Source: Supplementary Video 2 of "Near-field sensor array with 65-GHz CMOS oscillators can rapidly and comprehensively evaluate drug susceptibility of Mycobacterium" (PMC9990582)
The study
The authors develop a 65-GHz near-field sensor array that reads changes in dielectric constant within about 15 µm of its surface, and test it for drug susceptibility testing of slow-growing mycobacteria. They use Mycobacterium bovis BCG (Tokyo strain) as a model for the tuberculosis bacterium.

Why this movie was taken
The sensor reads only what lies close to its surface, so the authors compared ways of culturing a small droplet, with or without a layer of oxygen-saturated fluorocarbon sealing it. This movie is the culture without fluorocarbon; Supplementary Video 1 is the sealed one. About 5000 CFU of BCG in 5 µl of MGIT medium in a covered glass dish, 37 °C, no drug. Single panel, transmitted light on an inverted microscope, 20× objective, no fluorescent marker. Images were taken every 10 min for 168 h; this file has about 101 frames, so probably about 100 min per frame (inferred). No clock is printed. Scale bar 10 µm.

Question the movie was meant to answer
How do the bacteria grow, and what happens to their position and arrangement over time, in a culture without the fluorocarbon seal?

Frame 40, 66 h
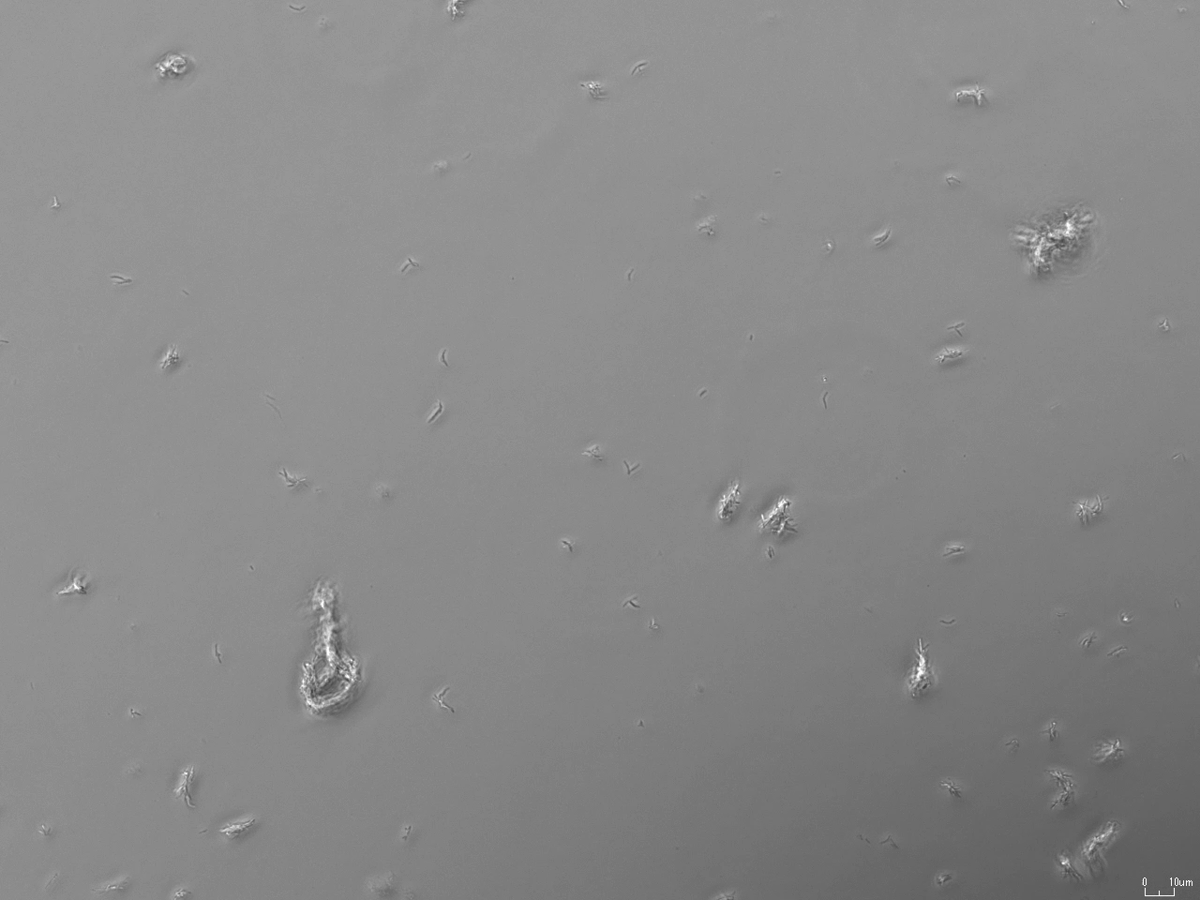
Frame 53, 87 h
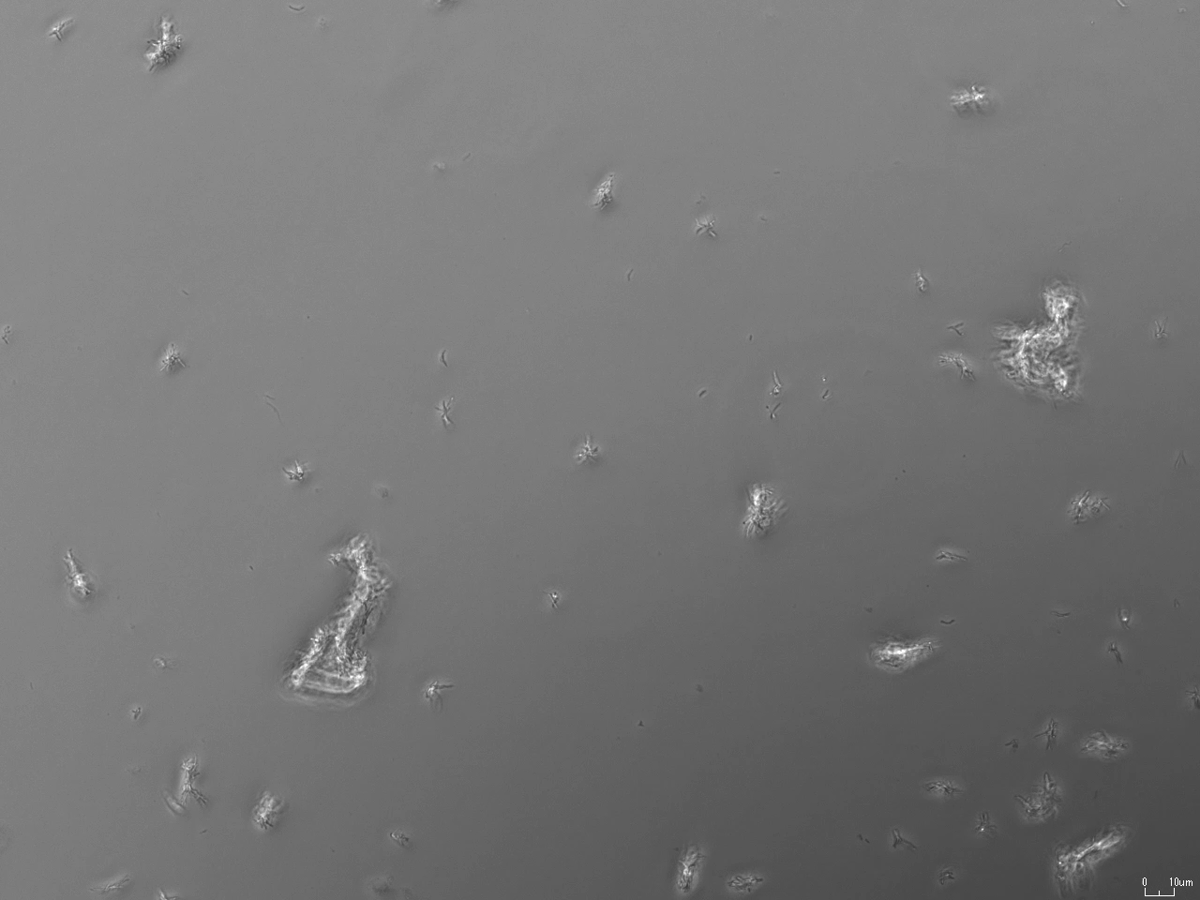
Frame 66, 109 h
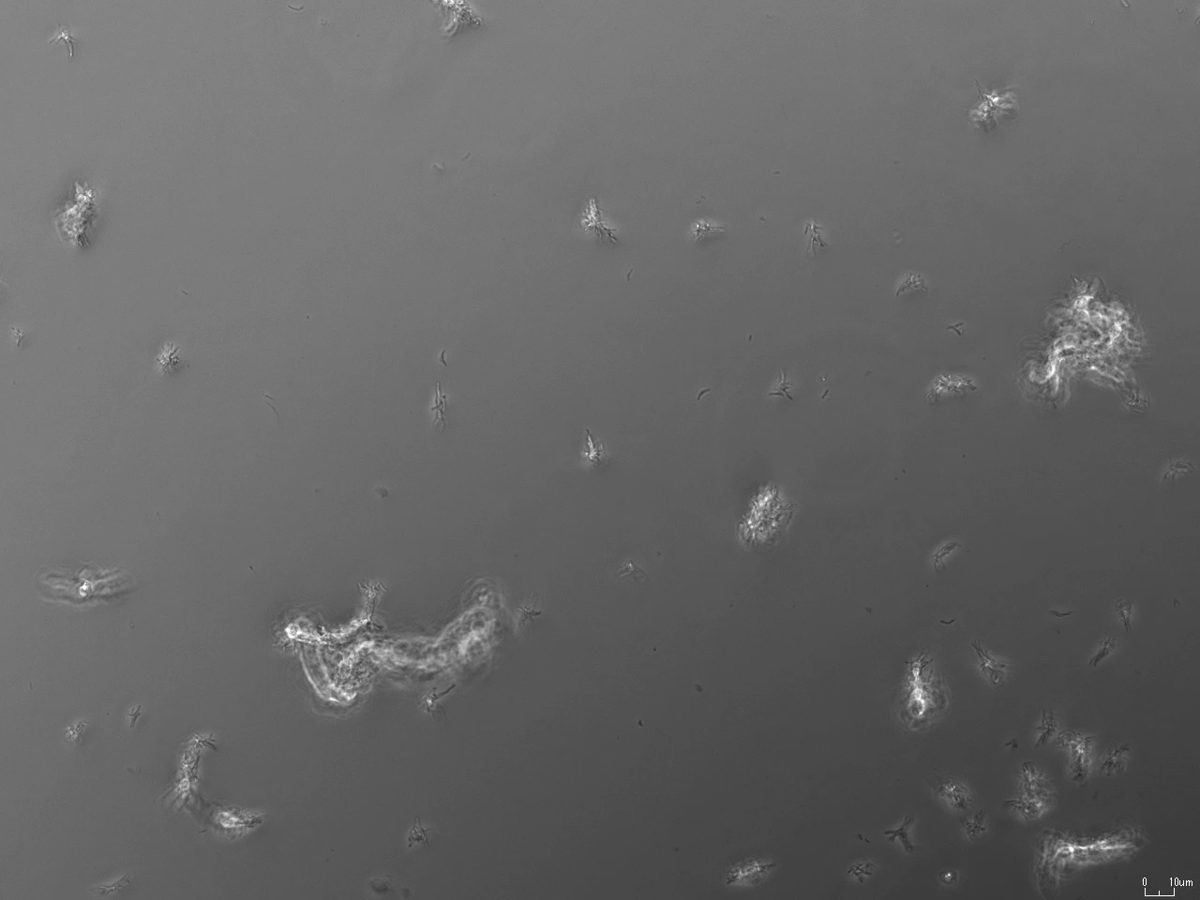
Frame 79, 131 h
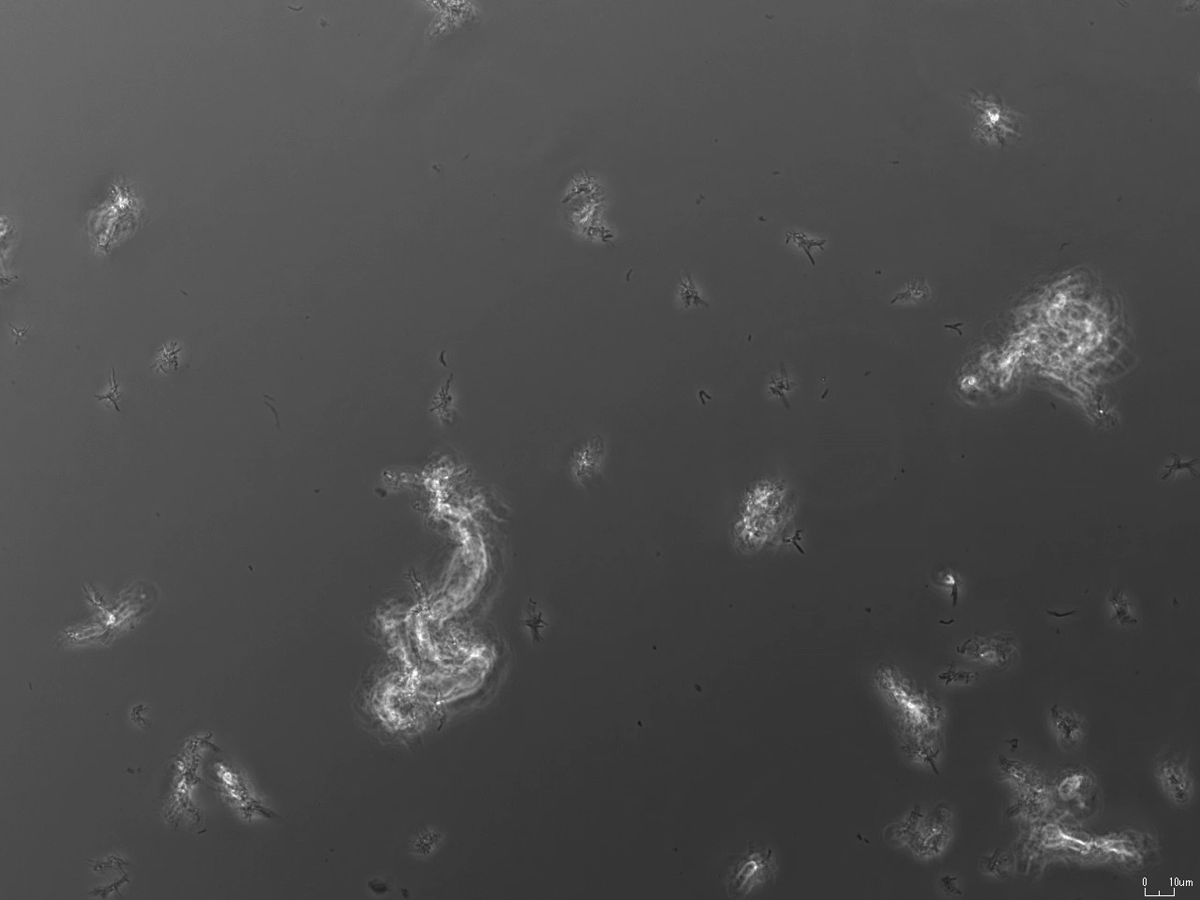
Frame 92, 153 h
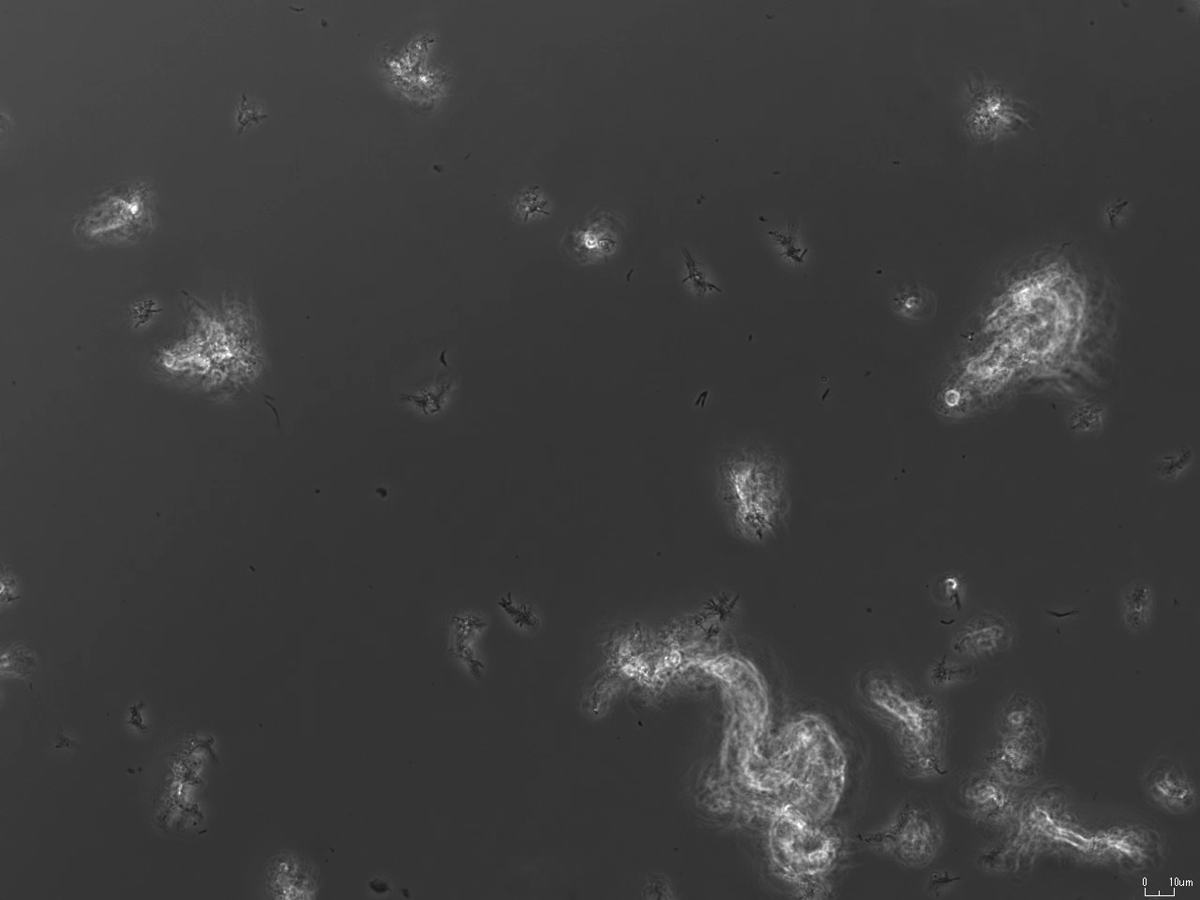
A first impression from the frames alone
Image contrast changes from shaded relief to dark rods on a dark field, so the light loss may record the drop's meniscus changing shape. Seen: until about 80 h cells look like shaded relief on mid-grey. A dark gradient starts in one corner and crosses the field. By about 115-140 h isolated rods and rosettes are uniformly dark and large clumps have bright outlines with halos. Cell-free areas darken as well, so bacterial absorption cannot explain it. Known: a curved meniscus can tilt light and misalign a phase ring; if this is phase contrast, restored alignment dims direct light and gives dark rods. Inference: the surface above the field slowly flattened or moved, probably by evaporation or spreading. This goes beyond the notes' dimming remark. It makes the movie an accidental gauge of drop shape, and it means area or brightness growth curves across the change are biased.

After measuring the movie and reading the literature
Drop's curved surface probably spoils, then restores, phase contrast
In one uncovered droplet of bacteria the image slowly changes from bright shaded relief to dark rods on a dark field, most likely because the slope of the droplet's surface above the camera decreases over the week and stops bending the microscope's light.

No one looked at the drop from the side or at the microscope's phase ring, and neither test can be run from the movies. What follows is one unsealed movie, one sealed movie and one printed unsealed field.

What is seen: the bacteria do not change colour; the light around them does. The background falls from 166 to 53, starting in the lower-right corner in the first frames and ending flat everywhere. Small objects that hardly move, chosen by their early appearance alone, become darker relative to their own surroundings in 21 of 23 cases. A dimming lamp would not do that.

Why a sloping liquid surface is the best reading: the background darkens along an axis of 60-66 degrees, and the bright side of cells, measured separately, points to a median of 63.7 degrees, within 15 degrees of 62 in 36 of 36 early frames. In the same frames, the brighter zone shows more relief than the darker one in 30 of 31. Dimming three early frames artificially leaves their relief in place. In phase contrast, a tilted surface pushes the illumination ring off the phase ring; as it levels, dark rods and halos return.

What speaks against a clean story: the sealed culture, although evenly lit throughout, also has weak relief on another axis, and it fades as the cells grow. So relief needs no curved air surface, and part of its loss may come from growth. Dark zones of the main movie show weakly reversed relief in 31 of 31 frames, which I cannot explain. Rod contrast follows local light better than time in only 5 of 7 rods. And a sealed drop under fluorocarbon is optically weak, so its even field does not show that its shape stayed fixed.

Whether the drop flattened, slid or both is open. The slope of brightness at a fixed grey level falls 1.7-2-fold, which favours flattening, but simple fits of flattening and sliding are close and neither is fully consistent. Evaporation is untested. The warning about growth curves is partly borne out: area rises 10-fold or 24-fold depending on the threshold, though true growth is unknown.

The paper prints the gradient in another unsealed field and its front in the Fig. 1E slices, and draws the dome in Fig. 1B, without comment in the text. The optics are known: PMC11972447 and PMC10082838 describe the same dark-to-bright transition across wells. What is left is the slow sweep over a week in an open drop: a caution when sealed and unsealed images are compared, not a biological result.

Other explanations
Lamp, exposure or camera drift (2%): predicts uniform dimming with unchanged relative contrast; a front crosses the field, 21 of 23 objects change relative contrast, and synthetic dimming does not remove relief.
Condenser or ring drift (7%): would act nearly equally across the field, so no travelling front (inference); the constant oblique relief in the sealed movie does show that the instrument has some residual misalignment, so it may add to the effect.
Growth and clumping (under 1% for the background, but a partial contributor to fading relief): empty areas darken, yet sealed relief also falls 1.74 -> 0.3 as cells grow.
Lid fogging (3%): may dim gradually; scatter should degrade contrast, which instead sharpens.
Focus or height drift (2%): frame 1 is unfocused and the reversed dark-zone relief may be related, but rods are sharp on both backgrounds.
Display scaling: the burned-in bar looks unchanged and the maximum is 255 in all 21 sampled frames.
Control caveat: fluorocarbon is close to water in refractive index (established knowledge), so a uniform sealed field does not show that the sealed drop kept its shape.

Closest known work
Nearest, opened: PMC11972447: shifts the annulus 0-1.5 mm and measures contrast and background brightness; a dark phase-contrast area passes into bright field away from a well's centre. Same optics and same signature, but in space across wells.
PMC10082838, opened: curved liquid displaces the annulus from the phase ring, leaving bright-field conditions; phase contrast is recognised by dark background and halo. Same mechanism; wells, not a drop over days.
PMC9317764, not opened (listing only): a confined drop's meniscus refracts bright-field light into a dark annulus related to meniscus shape.
PMC5472168 BaSiC, not opened (listing only): spatial shading and temporal drift bias quantification.
Left as new: only the time course, the zone sweeping across one field of an open microdrop in a week.

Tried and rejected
Rods selected for late darkness: selection favours the claim, replaced by 23 objects chosen early. Fixed-apex versus sliding-drop fits: not decisive; the 8.8-fold flattening from the first is not used as a volume estimate. Relief loss over time as sole proof: rejected, since sealed relief also fades. Growth bias: total area rises about 10-fold with an absolute cut (15,959 to 158,740 px) and 24-fold with a relative cut (8,865 to 209,551); sealed 30- and 22-fold. This shows threshold dependence, without known true growth; on single rods it is uneven (28 to 29 px in one, 12 to 110 in another). Clump area still rises at frame 101 by both cuts, but that measure is itself affected by contrast. Absolute curvature: not possible, drop radius and optics not given. Seven searches are six in number as listed; none returned the same effect followed over time in a drop; the search covers only open papers' titles and abstracts.

